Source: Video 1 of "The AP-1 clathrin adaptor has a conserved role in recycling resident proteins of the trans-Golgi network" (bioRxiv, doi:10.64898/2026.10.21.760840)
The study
The authors examine where AP-1, an adaptor for clathrin-coated vesicles, is located and what it does in membrane traffic, using human RPE-1 cells (retinal pigment epithelium) with and without µ1A, a subunit of AP-1.

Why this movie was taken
To follow a soluble secretory cargo in living cells. Cells were transiently transfected with ESCargo, a red fluorescent protein (DsRed-Max based) held as aggregates in the ER lumen until the small molecule SLF dissolves them, and with GalNAc-T2-HaloTag labelled with the far-red dye JFX650 to mark the Golgi. Colours are not stated for this movie; magenta is most likely ESCargo and green the Golgi marker. Protein synthesis was blocked with cycloheximide. Filming began after about 3 min in SLF. Two parts play one after the other: first a wild-type cell, then a µ1A knockout cell. Each frame is an average projection of a confocal z-stack, 60 s apart; the printed clock (min:s) runs from 00:00 to 30:00, presumably restarting for the second cell. Scale bar 5 µm.

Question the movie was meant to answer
How does the distribution of the cargo relative to the Golgi marker change over time after release, and does it differ between the two cells?

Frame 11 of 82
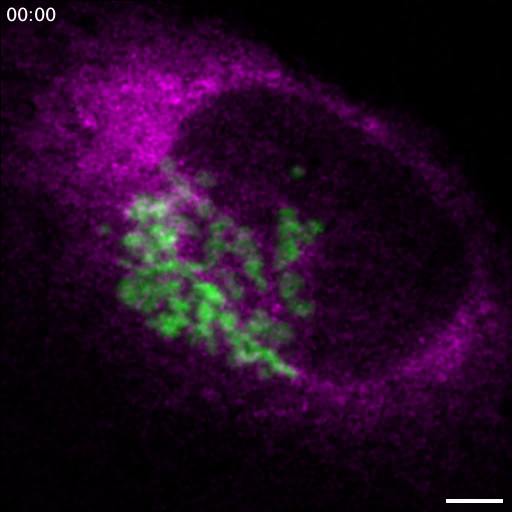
This RPE-1 cell, named wild type on the opening card, is at the start of a synchronised secretory wave. ESCargo sits in the ER lumen as aggregates too large to export until SLF breaks them up into soluble protein. From other work, such cargo leaves at ER exit sites, enters the cis-Golgi, crosses the stack and departs from the trans-Golgi in carriers bound for the plasma membrane. Cycloheximide stops new synthesis, so one finite pool is followed. AP-1 helps form clathrin-coated vesicles at the trans-Golgi and endosomes, and the comparison with µ1A loss tests whether soluble cargo needs it to reach, stay in or leave the Golgi.

After about 3 min in SLF, most cargo is still in the ER: its signal is a fine haze around the dark nucleus, densest in cytoplasm beside it, with no large aggregates, so dissolution is probably well advanced. GalNAc-T2 marks a Golgi ribbon of connected elements and small rings, beside and partly projected over the nucleus. Cargo overlaps the Golgi elements nearest the dense ER region, while many others carry mostly enzyme. The first cargo may be arriving there, although ER above or below the Golgi could add to this overlap in a z-projection.

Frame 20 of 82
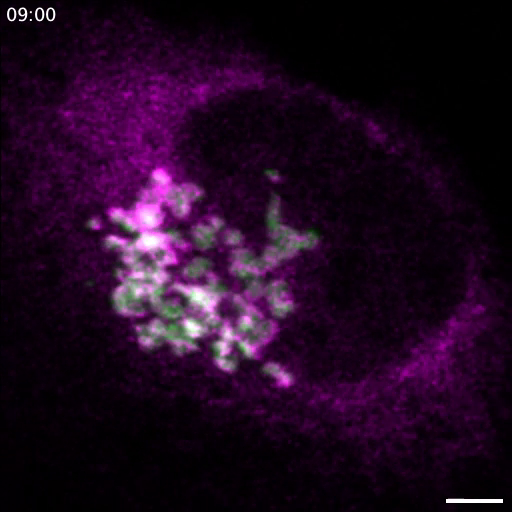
The cell moves its released cargo from the ER into the Golgi faster than the Golgi passes it on, so ESCargo becomes concentrated there. Over these 9 min the ER haze fades, while cargo rises on the GalNAc-T2 elements. Because overlap grows as the ER dims, ER lying above or below the Golgi cannot explain it, which supports genuine arrival.

Filling is uneven. Elements beside the densest ER load first, clearly by 2–4 min, and remain richest; by 8–9 min nearly all the others carry cargo too, those over the nucleus more weakly. Probably each stack is fed mainly by nearby ER exit sites, with limited mixing along the ribbon. At 9 min some cargo lies at the edges of the enzyme signal, perhaps in cisternae with less GalNAc-T2, though Golgi movement between channel exposures could add offset.

A Golgi extension appears to separate from the main ribbon by 8 min, still carrying both markers. Cargo remains in the ER, and no clear stream of post-Golgi carriers is visible yet.

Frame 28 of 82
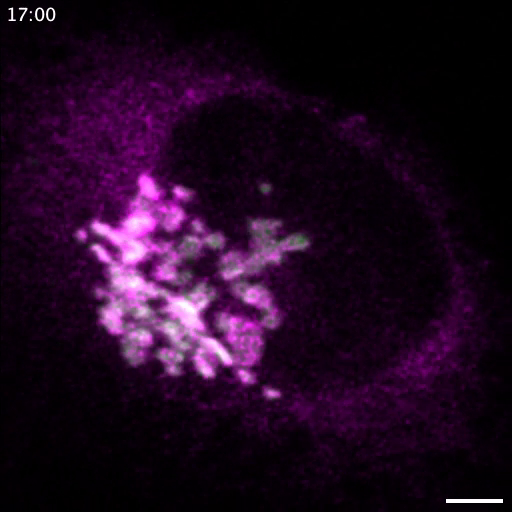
The Golgi is still gaining ESCargo, now in nearly every part of the ribbon, so entry from the ER continues to exceed any exit. Between 9 and 17 min the ER haze thins further but persists, the cargo signal on the Golgi rises by about 30%, and the total cargo in view stays almost constant. The cell is therefore mainly moving its cargo from ER to Golgi, with little lost to secretion. Cargo comes to outweigh GalNAc-T2 in many elements, and because the enzyme signal itself holds steady, bleaching of its dye does not explain that shift.

The early-loading side remains richest and the elements over the nucleus still lag, which supports local feeding with slow mixing along the ribbon. The Golgi extension over the nucleus shortens and broadens by about 14 min. A small Golgi piece beyond its tip, separate since the start, stays cargo-poor, as expected if it has little supply. The piece that broke off the lower edge earlier carries as much cargo relative to enzyme as the main ribbon or more, so isolation alone does not leave a piece empty; it may have taken its cargo with it.

One rounded element nearest the nucleus becomes patchily cargo-rich with relatively little enzyme, perhaps cargo moving into later, GalNAc-T2-poor cisternae. Stack layers are not resolved here, and no clear wave of post-Golgi carriers has appeared.

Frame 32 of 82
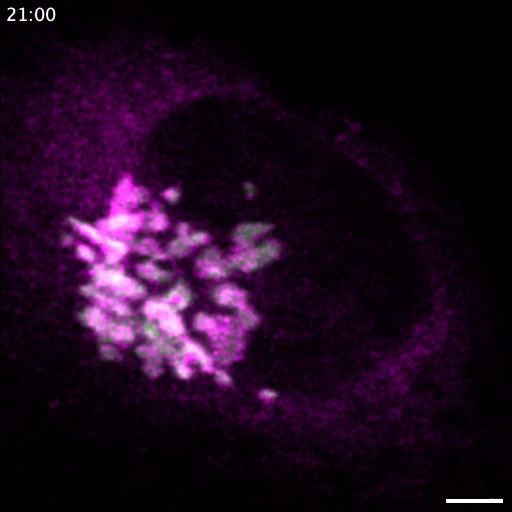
The Golgi is now close to holding steady, probably because cargo leaves it nearly as fast as the ER supplies it. From 17 to 21 min the ER haze goes on thinning at about its earlier pace, yet the typical Golgi element gains only a few per cent, and the total cargo in view, constant until about 16 min, begins to fall slightly. That fits the first net export from the cell, though the richest elements are at the display's limit and could hide some gain. The visible gain is mainly in the lagging central elements, where cargo increasingly matches or outweighs GalNAc-T2. That evens out the ribbon somewhat, through late delivery or slow lateral mixing, which this movie cannot separate. The tip over the nucleus and the small isolated piece beyond it stay relatively enzyme-rich.

The ribbon keeps remodelling as it fills. The extension's thin finger draws in and thickens by about 19 min, and the arc-shaped element beside the patchy, cargo-rich one comes to abut it, although projection cannot show whether they fuse. At the ER-facing apex, a cargo-rich zone with little enzyme broadens; it could be pre-Golgi membrane or trans-Golgi, and neither marker distinguishes them. I still see no sustained stream of carriers.

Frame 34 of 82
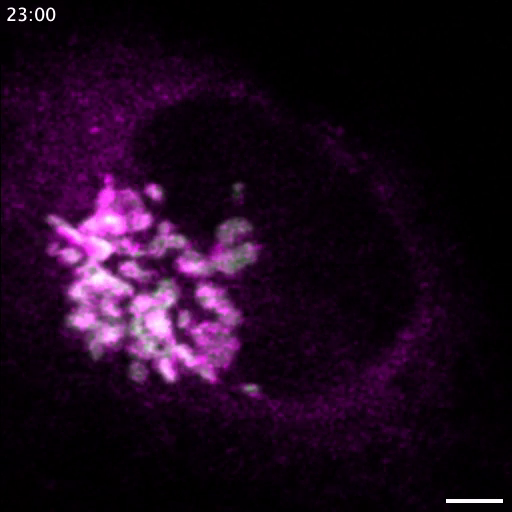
The Golgi still retains its ESCargo load, and its overall content looks nearly steady as the ER haze changes little over these 2 min. What shifts is mostly inside the ribbon. By 23:00 cargo and GalNAc-T2 look less evenly mixed in several elements, with cargo-rich patches or rims beside enzyme-rich parts. One such patch lies where the enzyme-rich extension over the nucleus meets its neighbour. Cargo may be moving into GalNAc-T2-poor cisternae or trans-Golgi membrane, or entering the extension along the ribbon. Because the cargo-rich sides face different directions, a simple shift between channels is an unlikely full explanation, though the sharper view at 23:00 may exaggerate the contrast.

The ribbon keeps remodelling: the extension's upper lobe curls, and a small enzyme-containing element becomes distinct from the lower edge. One cargo-only punctum appears in the ER-rich cytoplasm at 23:00. It could be an ER-to-Golgi intermediate or a post-Golgi carrier, and on its own does not show export.

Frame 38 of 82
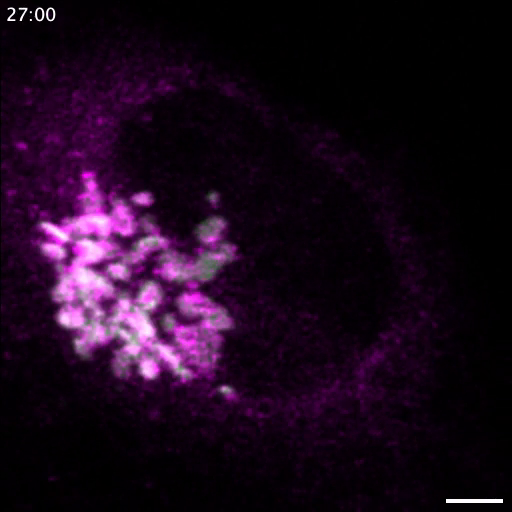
The cell is probably now sending ESCargo beyond the Golgi, although the Golgi load holds. From 23 to 27 min the ER haze thins further without any matching gain in the Golgi, so the total cargo in view drops by about 7% while the GalNAc-T2 signal stays constant. By 27:00 several small puncta carry cargo without detectable GalNAc-T2, mainly in the cytoplasm beyond the ER-facing apex, with a few fainter ones elsewhere. Only isolated candidates are visible at 24:00 and 25:00. Their lack of enzyme and peripheral positions fit post-Golgi carriers, but ER-to-Golgi intermediates or endosomes would look similar, and a fading ER also makes puncta easier to see. One-minute sampling is too sparse to follow any of them from the Golgi to the surface.

At the apex, the cargo-rich zone narrows and by 26:00–27:00 projects as a thin, beaded extension, with a very faint GalNAc-T2 thread reaching beyond it. It could be a forming export tubule that carries a little enzyme, though no detachment is visible. Within the ribbon, one element has a cargo-rich core with an enzyme-rich rim, further evidence that the two proteins are unevenly distributed. The piece over the nucleus remains enzyme-rich, still consistent with poor supply or slow mixing.

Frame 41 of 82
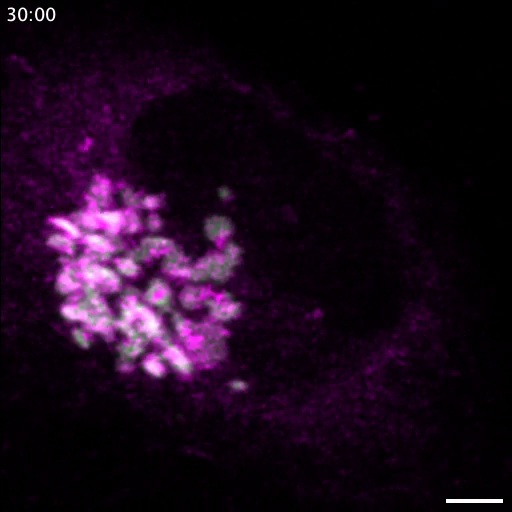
By 30:00, about 33 min into SLF, the Golgi still holds most of the visible ESCargo, but the cell is losing cargo overall. Total cargo in view is about 15% below its level during filling, whereas it did not fall during the first 15 min of imaging, so secretion explains the loss better than steady bleaching. About a third of the initial ER signal remains, so delivery is not finished, and the Golgi load dips only slightly at 29–30 min. Exit has therefore roughly caught up with entry, without yet draining the ribbon.

The apical extension is beaded and thin until 28:00, then shortens and broadens. A bright cargo spot without clear GalNAc-T2 enrichment lies about 2 µm beyond it at 29:00, beside a faint GalNAc-T2 thread, and one lies about 3 µm beyond it at 30:00. Its tip may have pinched off, but one-minute gaps cannot link these objects. Cargo-only puncta and short streaks are now about twice as common as earlier, some near the cell's outer regions, strengthening the case for post-Golgi export, although endosomes remain possible.

Within the ribbon, the cargo-rich core with its enzyme-rich rim persists, and a cargo-rich patch sharpens in the rounded element beside the nucleus. Cargo is probably gathering in GalNAc-T2-poor, perhaps trans-Golgi, membrane before leaving. The pieces over the nucleus stay relatively enzyme-rich, so lateral mixing remains incomplete.

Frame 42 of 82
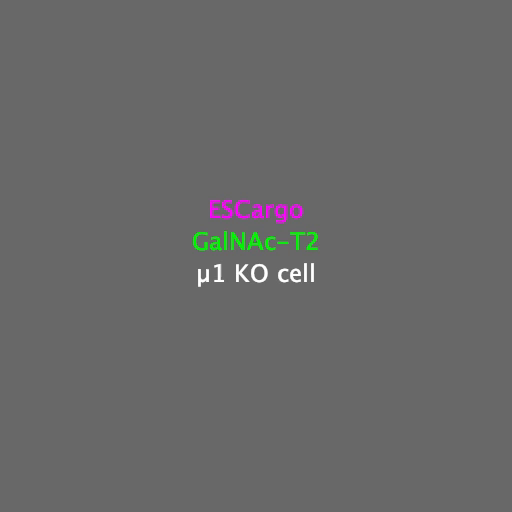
No cell is imaged here: this title card ends the wild-type sequence and introduces the µ1 knockout cell, so nothing can be said about cargo movement across the break. It repeats that the markers are ESCargo and GalNAc-T2.

The wild-type cell sets the reference: early filling near the dense ER, a nearly steady Golgi load from about 17 min, and from then a gradual fall in total cargo with candidate carriers by 30 min. In cells from AP-1 knockout mice, the mannose 6-phosphate receptor builds up in peripheral endosomes, which supports a role for AP-1 in return traffic [PMC2845799]. If soluble cargo needs AP-1 to leave, the knockout Golgi should hold it at least as long. If AP-1 helps keep or return cargo or Golgi machinery, cargo might leave sooner or distribute differently; if it is dispensable, the time courses should match. With one cell of each, differences in expression or ER supply could also matter.

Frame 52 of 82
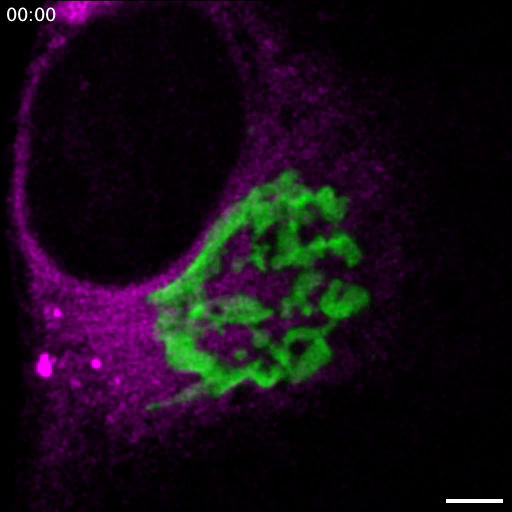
The µ1A knockout cell is at the same starting point as the wild-type cell: about 3 min into SLF, its ESCargo is still mainly in the ER, visible as a perinuclear haze that is densest just beside the Golgi. GalNAc-T2 marks a broad, connected ribbon next to the nucleus, with loops and a thin finger, so losing µ1A has not scattered the Golgi or displaced most of this enzyme from it. A few tiny GalNAc-T2 specks already lie outside the ribbon, as one or two did in the wild-type cell.

Most Golgi elements carry mainly enzyme. Cargo overlaps it modestly at the ER-facing edge and in the finger, which could be first arrivals or ER lying above or below. The gaps between elements contain only ER-like haze, so the Golgi has not yet concentrated cargo.

Unlike the wild-type cell at its start, this one has a few very bright, enzyme-free cargo spots in the ER-rich cytoplasm. They are probably undissolved aggregates, which should shrink in SLF, or cargo already in lysosomes, which should persist. This early, they are unlikely to be newly exported carriers.

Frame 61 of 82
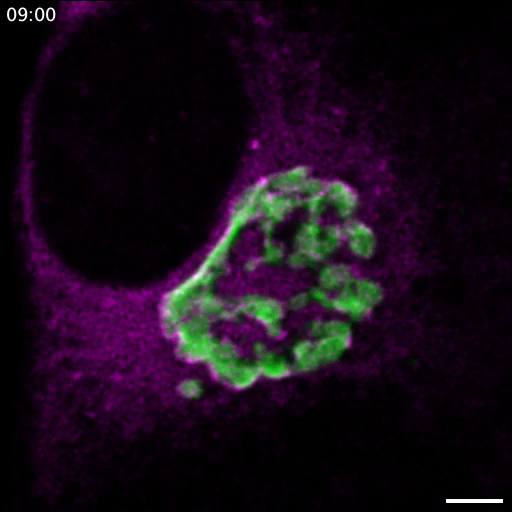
The µ1A knockout cell delivers ESCargo from the ER to the Golgi, so AP-1 containing µ1A is not essential for this step. The ER haze fades while cargo builds up on GalNAc-T2 elements, faintly by 3 min and clearly by 5–7 min. That is perhaps slightly later than in the wild-type cell, but differences in ER load or aggregate dissolution could explain it.

Filling again starts on the side facing the dense ER. By 9 min, cargo forms a thin rim along much of the ribbon's outer boundary, while several inner elements remain enzyme-rich. Rims facing different directions argue against a simple channel shift. They may be cis-Golgi membranes receiving ER cargo, although the stack's polarity is unmarked.

The very bright spots are gone by 1 min, which favours dissolving aggregates over lysosomes, though movement out of the imaged volume is possible. The Golgi finger separates and rounds up, retaining both markers. No clear wave of export is visible.

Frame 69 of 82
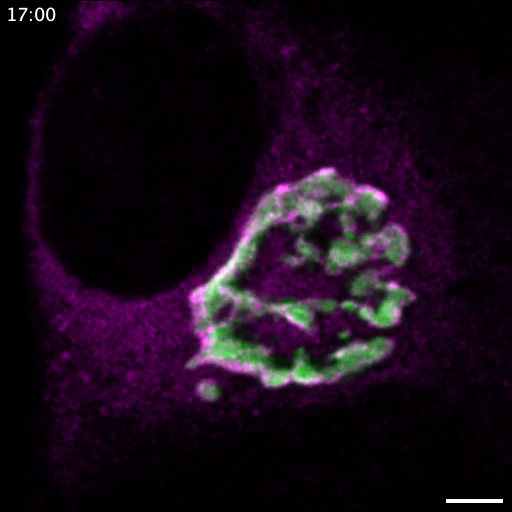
The µ1A knockout cell keeps loading ESCargo into its Golgi, and entry still exceeds any exit: cargo rises across most of the ribbon between 9 and 17 min while the ER haze thins but remains. Inner elements, once almost pure enzyme, now carry both markers, so cargo is reaching beyond the early-loading boundary.

The outer rim strengthens instead of fading as the interior fills, clearly from 13 min, and by 17 min has several cargo-rich, GalNAc-T2-poor patches. If the rim is cis-Golgi, as I suggested, continued ER delivery or slow onward movement could keep it full. A companion movie of cargo leaving the Golgi, in another knockout cell, fits that reading: the outer edge empties first and the last cargo lies along the inner face. Trans-Golgi patches within the rim are not excluded, since no polarity marker is present. GalNAc-T2 still dominates some lower and inner elements, whereas cargo had overtaken it in many wild-type elements by this time, though cargo expression or enzyme labelling could explain that.

From about 14 min, the ribbon extends a thin spike carrying both markers near the detached piece, which has gained some cargo. I see no clear wave of export.

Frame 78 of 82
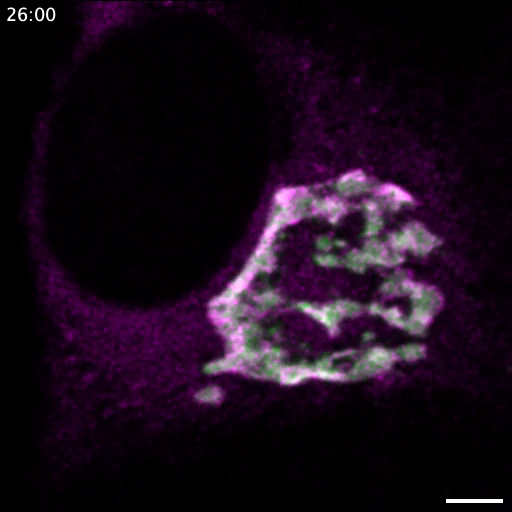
The µ1A knockout Golgi is still filling, more slowly: between 17 and 26 min ESCargo spreads through almost the whole ribbon, its typical level rises by about another fifth, and nothing drains visibly. The wild-type Golgi had levelled off by about 20 min. The lower ribbon, still dominated by GalNAc-T2 at 17 min, becomes well mixed between about 21 and 25 min, so its earlier lag looks like a delay, not a block. The enzyme signal stays constant, so the change in balance is real cargo gain.

The outer rim stands out less mainly because the interior catches up, while the rim itself dims slightly. This fits cargo moving inward from early-loading membranes, through the stacks or along the ribbon, and favours an outer cis side without proving it. Strong cargo-rich patches persist at the upper corners, while a few small inner elements remain enzyme-rich, probably poorly supplied or weakly connected.

The spike thickens without visibly rejoining the detached piece. The ER haze thins slowly. From about 19 min, faint GalNAc-T2 specks become more common in the cytoplasm away from the nucleus, some with cargo, and fine threads fringe that side of the ribbon by 23–24 min, perhaps small carriers or tubules leaving the Golgi. Cargo puncta are about as frequent as in the wild-type cell at this time.

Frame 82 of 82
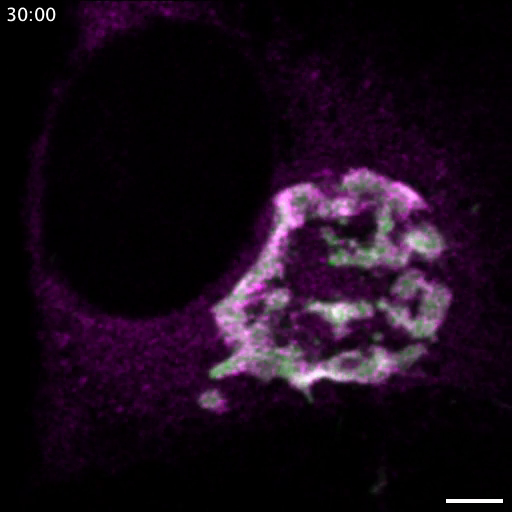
The µ1A knockout Golgi ends with its highest cargo load: ESCargo in the ribbon still creeps up to 30:00, some ER haze remains, and total cargo in view has not fallen as it did in the wild-type cell. Loss of µ1A therefore blocks neither Golgi entry nor filling. The later plateau and the absence of net loss would fit slower transit or export, but one cell of each cannot show it.

The main event is tubulation. A short projection leaves the upper corner at 27:00 and another grows from the lower edge by 28:00. At 28:00–29:00 long, very thin GalNAc-T2 threads radiate from several sides of the ribbon. The clearest, at 29:00, is almost 9 µm long, ends in a small bulb and carries faint cargo. At 30:00 the bulb remains but only a fragment of thread lies between it and the ribbon, so this tubule has probably broken. AP-1 is thus not needed to form such tubules. In HeLa cells, AP-1 is found on Golgi-to-surface tubular carriers but is thought to retrieve proteins from post-Golgi compartments [PMC10996651], so its loss might let enzyme stray. However, the wild-type cell also had a faint enzyme thread, and the brighter enzyme signal here makes tubules easier to see.

Cargo-rich patches persist at the outer rim, and the detached piece now shows a cargo-rich edge, so the two proteins remain unevenly distributed.

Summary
SLF dissolves ESCargo aggregates in the ER, and the freed soluble protein can then be exported to the Golgi. Cycloheximide blocks new synthesis, so one finite pool is followed.

In the wild-type cell, cargo begins as ER haze (00:00). It concentrates on GalNAc-T2 elements nearest the dense ER by 2–4 min and on nearly all of them by 8–9 min. The Golgi load levels off at about 17–20 min. Total cargo in view, constant until about 16 min, then falls by about 15% by 30 min while the ER keeps emptying, so exit has probably caught up with entry. Enzyme-free puncta, possibly carriers, become more common from 27 min.

The µ1A knockout cell also starts with mostly ER cargo, plus bright spots that are gone by 1 min. Cargo builds up clearly at 5–7 min, outlines the ribbon at 9 min, and reaches the lagging lower ribbon by 21–25 min. Its Golgi load is still creeping up at 30:00, with no fall in total cargo. Faint GalNAc-T2 specks increase from about 19 min, and at 28–29 min long, thin GalNAc-T2 tubules radiate from the ribbon.

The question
The movie answers this partly. In both cells, cargo moves from ER haze into membranes overlapping or adjoining GalNAc-T2 and is largely still there at 30:00 (wild type, frames 11, 32 and 41; knockout, frames 52, 61 and 82). Loss of µ1A therefore does not block ER-to-Golgi delivery.

The knockout cell approaches its maximum later, with a marked outer rim (frames 61–69). It shows no net cargo loss, whereas the wild-type cell does, and it has fewer cargo puncta at the end (27–30 min) but more enzyme-containing tubules and specks. The enzyme signal is constant in both cells, so its bleaching does not create these patterns. One cell of each, with unknown differences in expression and ER load, cannot tie them to AP-1. Filming ends before the Golgi empties. In the companion movie of Golgi export, both a wild-type and a knockout cell lose most Golgi cargo within 20 min, so µ1A loss does not block exit; the knockout signal starts too saturated there to compare rates.

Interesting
First, the knockout forms tubules up to about 9 µm long that carry GalNAc-T2 and faint cargo, and one probably breaks. AP-1 is not needed to form them and may retrieve enzyme that enters them, but confidence is low: the wild-type cell also shows a faint enzyme thread, and a companion wild-type cell has enzyme specks. Faster imaging of many cells, with µ1A re-expression and staining of endogenous enzyme, would test it.

Second, cargo and enzyme separate within the Golgi, as a cargo-rich core with an enzyme rim in the wild-type cell (27–30 min) and an outer cargo rim in the knockout (from 9 min). The knockout's outer edge fills first here and, in another knockout cell, empties first, so it is probably cis, at moderate confidence. Super-resolution imaging with cis- and trans-Golgi markers would test this.

Third, elements near the dense ER fill first, while the wild-type pieces over the nucleus stay enzyme-rich to 30:00. Local supply with slow lateral mixing is likely, at moderate confidence. Mapping ER exit sites and photobleaching or photoactivating cargo in one part of the ribbon would separate the two.

